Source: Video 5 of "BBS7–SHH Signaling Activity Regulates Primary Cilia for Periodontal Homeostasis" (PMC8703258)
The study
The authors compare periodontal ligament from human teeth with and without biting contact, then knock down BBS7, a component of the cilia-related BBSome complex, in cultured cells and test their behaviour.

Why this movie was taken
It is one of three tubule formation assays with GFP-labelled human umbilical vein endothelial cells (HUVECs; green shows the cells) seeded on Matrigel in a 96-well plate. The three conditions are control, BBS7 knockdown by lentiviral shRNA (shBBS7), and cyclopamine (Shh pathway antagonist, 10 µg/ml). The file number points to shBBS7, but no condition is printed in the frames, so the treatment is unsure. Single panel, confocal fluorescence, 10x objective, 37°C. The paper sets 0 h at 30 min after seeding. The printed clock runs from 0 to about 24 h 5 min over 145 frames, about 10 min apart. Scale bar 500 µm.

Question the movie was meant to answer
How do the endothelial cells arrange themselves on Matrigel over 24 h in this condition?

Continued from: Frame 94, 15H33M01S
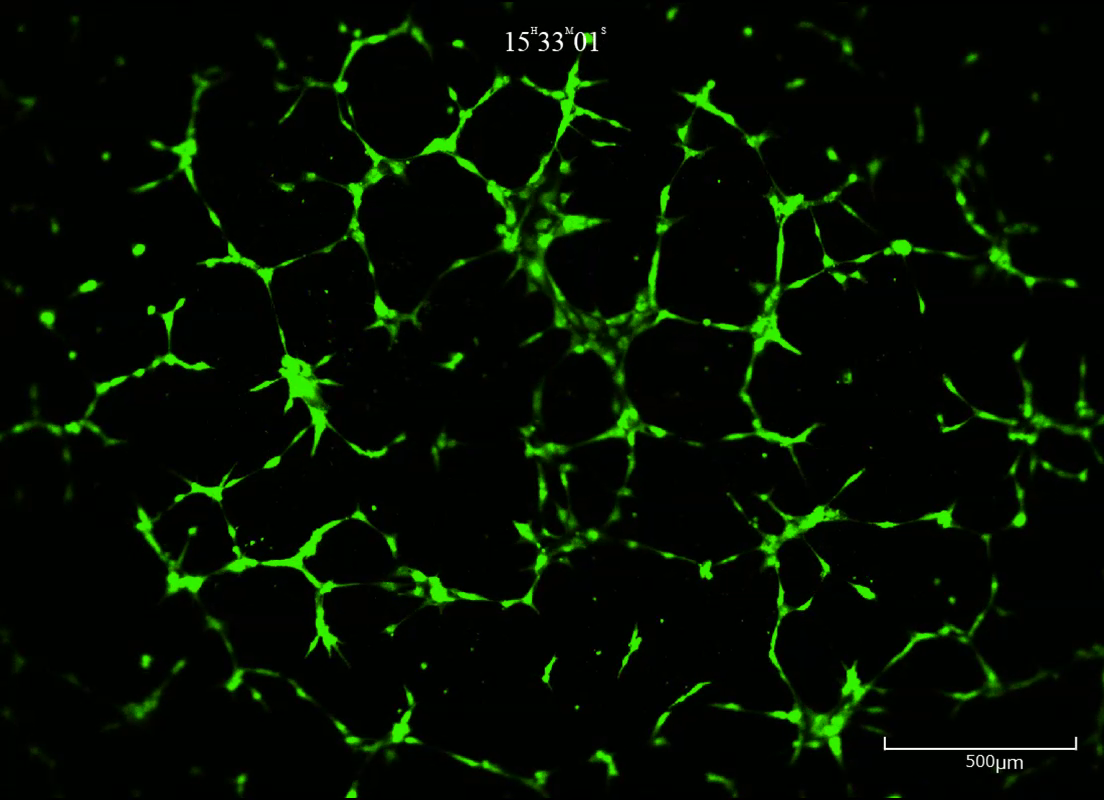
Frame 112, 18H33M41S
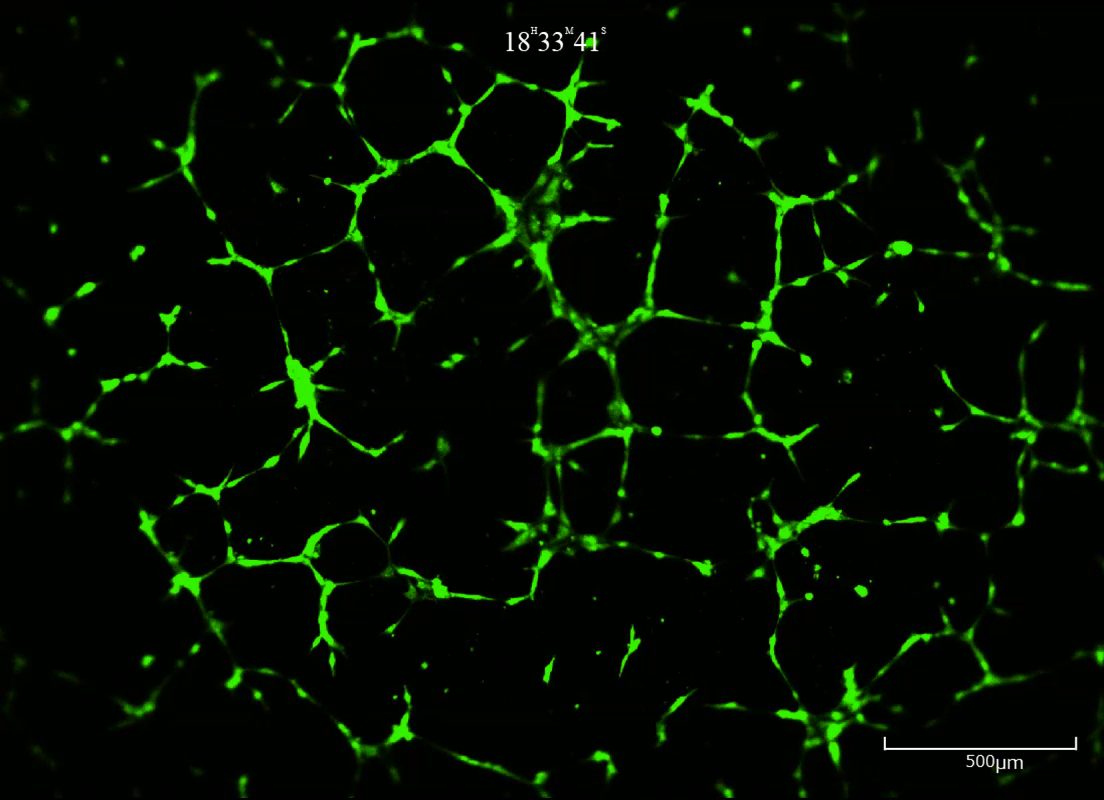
The endothelial cells are now mainly refining the framework: crowded areas thin into cords, short gaps close, and some long strands fail. Cells at the central node spread along its branches, leaving a slim Y-shaped junction, while the patch above tightens along its margin. Below the node, a loose cross-link fills into a straight, continuous cord. Near the top, neighbouring branches meet and close a mesh; at lower left, the arch reaches the cord beneath it.

Meanwhile the lower central chain loses its link to the lower-right cluster at about 16 h, and the thin strand from the small left-centre clump to the central patch breaks at about 18 h. Beside the lower-right cluster, the side branch breaks into small round bodies late in the interval, while a nearby elongated cell rounds up. This probably reflects detachment or death, though no death marker is shown.

The lower cord from the lower-left network to the lower central chain is still continuous but thinner, so along with the upper chain it keeps left and centre joined while the horizontal cord above it stays broken.

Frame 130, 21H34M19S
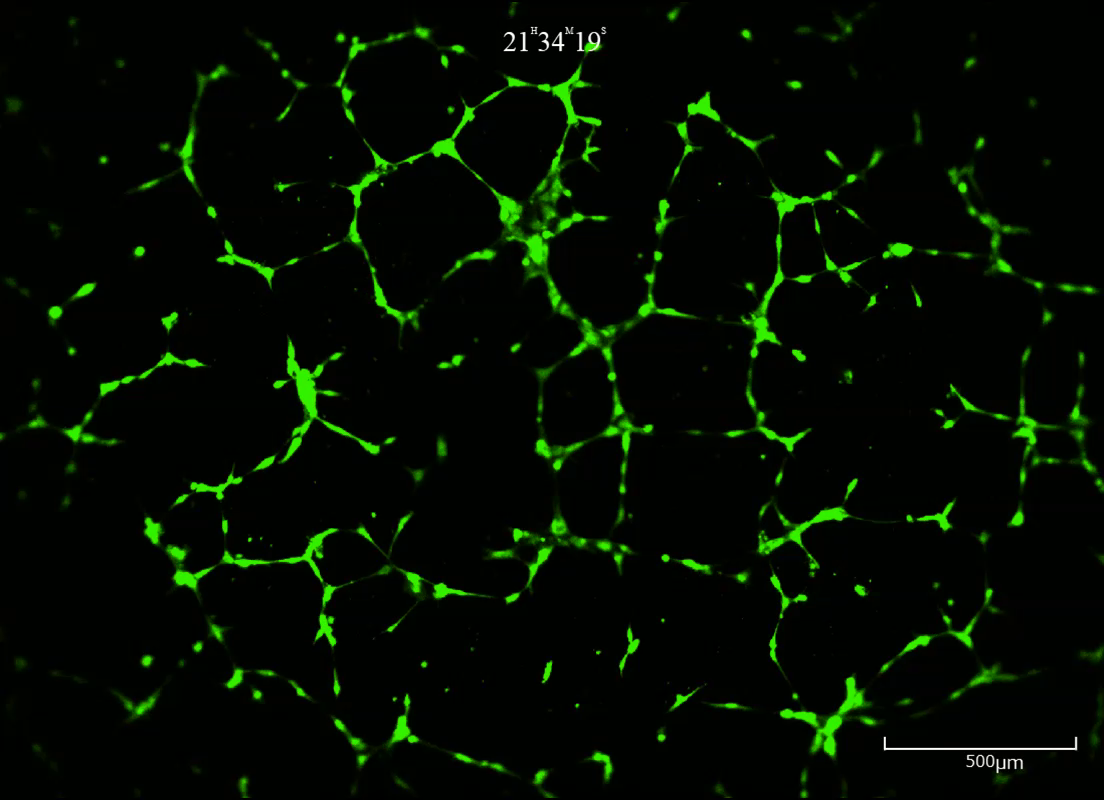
The endothelial cells are now thinning the framework more than extending it, as new short links only partly offset failing spans. Around the Y-junction, the dim left-hand cells reach the node by about 20 h and close a mesh, while the double cord beneath them is reduced to one fine strand. Cells bead along several slender cords, probably because adhesion stretches thin between spaced-out bodies.

On the left, the lower cord pulls apart at its narrowest point between about 19 and 20 h, and by about 20 h the upper chain loses its strand to the spiky clump, which stays connected through its lower arm. The lower-left network is therefore now essentially cut off from the centre. Within it, the fine strand beneath the arch parts at about 19 h and re-forms before 21 h, so short gaps can still be repaired. The lower central chain splits at about 21 h, and its outer piece shifts toward the lower-right cluster. That fits unequal pull after one anchor slips, though force is not measured.

The lower-right cluster loses most of its round bodies, then gains cells linking it upward to the right-hand chain. Survivors there can therefore still reconnect. Most large meshes persist, so this is gradual attrition rather than collapse.

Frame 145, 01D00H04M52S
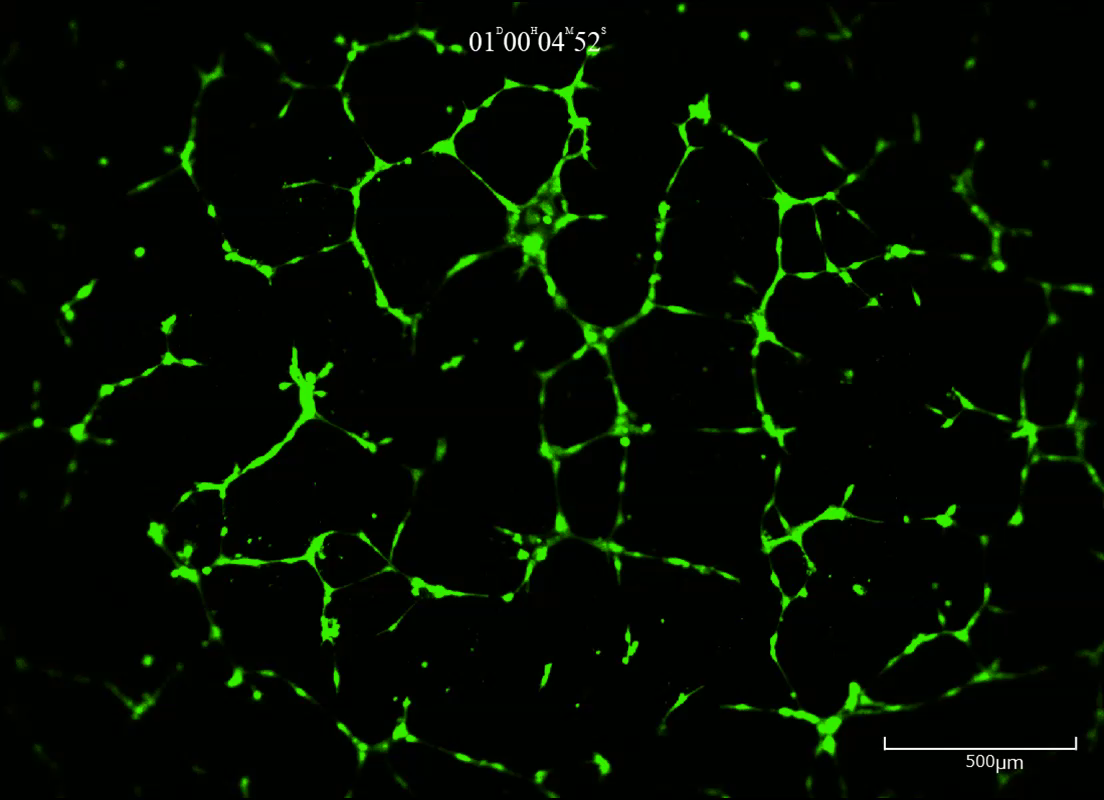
The endothelial cells end the day still repairing their network while some long spans fail. The spiky clump feeds cells into its lower arm, which fills from a beaded strand into a smooth, continuous cord by about 23 h, while its side arm keeps only a thin tether. The outer piece of the lower central chain rejoins by about 22 h 45 min, so that split was temporary. Late in the interval, a cell on the lower-left network stretches up to two dim cells, and small loops close near the top and in the lower right.

Against this, the upper chain, the remaining tie between left and centre, snaps within the last 10 min: a well-filled cord near the top parts, leaving a beaded stub. Rapid parting fits a cord held under tension, though force is not measured. The lower-left arch also opens at about 23 h, a far-right span parts shortly before that, and the lower-right cluster loses its upper link to the right-hand chain but keeps its lower one. More round bodies appear in the central patch and several lower clumps, probably reflecting weakened adhesion or death, though mitotic rounding cannot be excluded.

By 24 h the cells therefore hold a partly connected, thinning network with many unfinished meshes. The control cells at this clock still form one connected mesh of thick cords, but they began much denser, so BBS7 loss is only one possible reason.

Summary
Endothelial cells on Matrigel adhere, pull on the gel and follow contacts with neighbours, turning scattered cells into cords; the traction and adhesion machinery is known from other work, not imaged here. At 0 h the cells are round and mostly separate. By 2 h they gather into clumps and short chains, and from about 3 h 40 min to 5 h 20 min cells at clump margins elongate and bridge the gaps. Loops begin closing around 7 h, and by 10 h cords between fairly stable nodes enclose many meshes. Total cord length stays highest from about 10 to 15.5 h, while crowded nodes thin into cords and losses approach gains, and is about 20% lower at 24 h. After 15.5 h, attrition slowly outpaces repair: long spans break, some re-form, and round bodies appear beside failing cords. The lower-left network separates from the centre at about 19 to 20 h, and the upper chain snaps in the last 10 min. At 24 h slender cords still frame several large meshes, especially around the centre, but the left and right sides are fragmented. Labelled area peaks near 7 h and then falls, so the pattern fits rearrangement, then loss or compaction, of existing cells more than growth in number.

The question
The cells form a polygonal but incomplete network that assembles over about 10 h, is most extensive from roughly 10 to 15.5 h and thins without collapsing by 24 h. Compare 0 h (single cells), 5 h 20 min (linked clumps), 10 h 12 min and 15 h 33 min (meshes) and 24 h 5 min (thinner, broken cords). The supplement lists this well as shBBS7. In the control well, cells already enclose round gaps by 2 h and hold one connected mesh of thick cords at 24 h, with over 90% of labelled area in one piece against about a tenth here. In the cyclopamine well, branching cords form by 3 h, then retract to isolated clumps and a few cords by 24 h; this well is slower but lasts longer. The direction fits weaker network formation after BBS7 knockdown. However, the control field starts with about 2.5 times and the cyclopamine field about twice as many labelled bodies, and seeding density itself alters network form and stability (PMC12492523). With one well each and no reporter for cilia, BBS7 or Shh, the movies cannot separate BBS7 loss from sparse seeding. The cells here can plainly still adhere, elongate and connect.

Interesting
Links often follow earlier contacts. Cells fill thin tethers (left edge, 2 h 20 min to 3 h 40 min), and some broken spans re-form along much the same path. Strained gel or leftover membrane threads could guide them. Confidence is moderate; cutting cords by laser while imaging gel beads and a membrane dye would test it.

The crowded central node at 10 h becomes a slim Y-junction by about 18.5 h, as if supplying cells to its branches. Confidence is moderate, because death or focus changes could also remove cells. Tracking nuclei with a death marker would separate these.

Several cells in the lower central gaps elongate yet stay unconnected from about 10 to 24 h. Spreading alone is therefore not enough; neighbours may lie beyond mechanical sensing range, or the cells may lack directed motility. Their isolation is clear, the cause a guess. Matching seeding density between control and shBBS7 wells and varying gel stiffness, with traction microscopy and cilia staining, would test it.

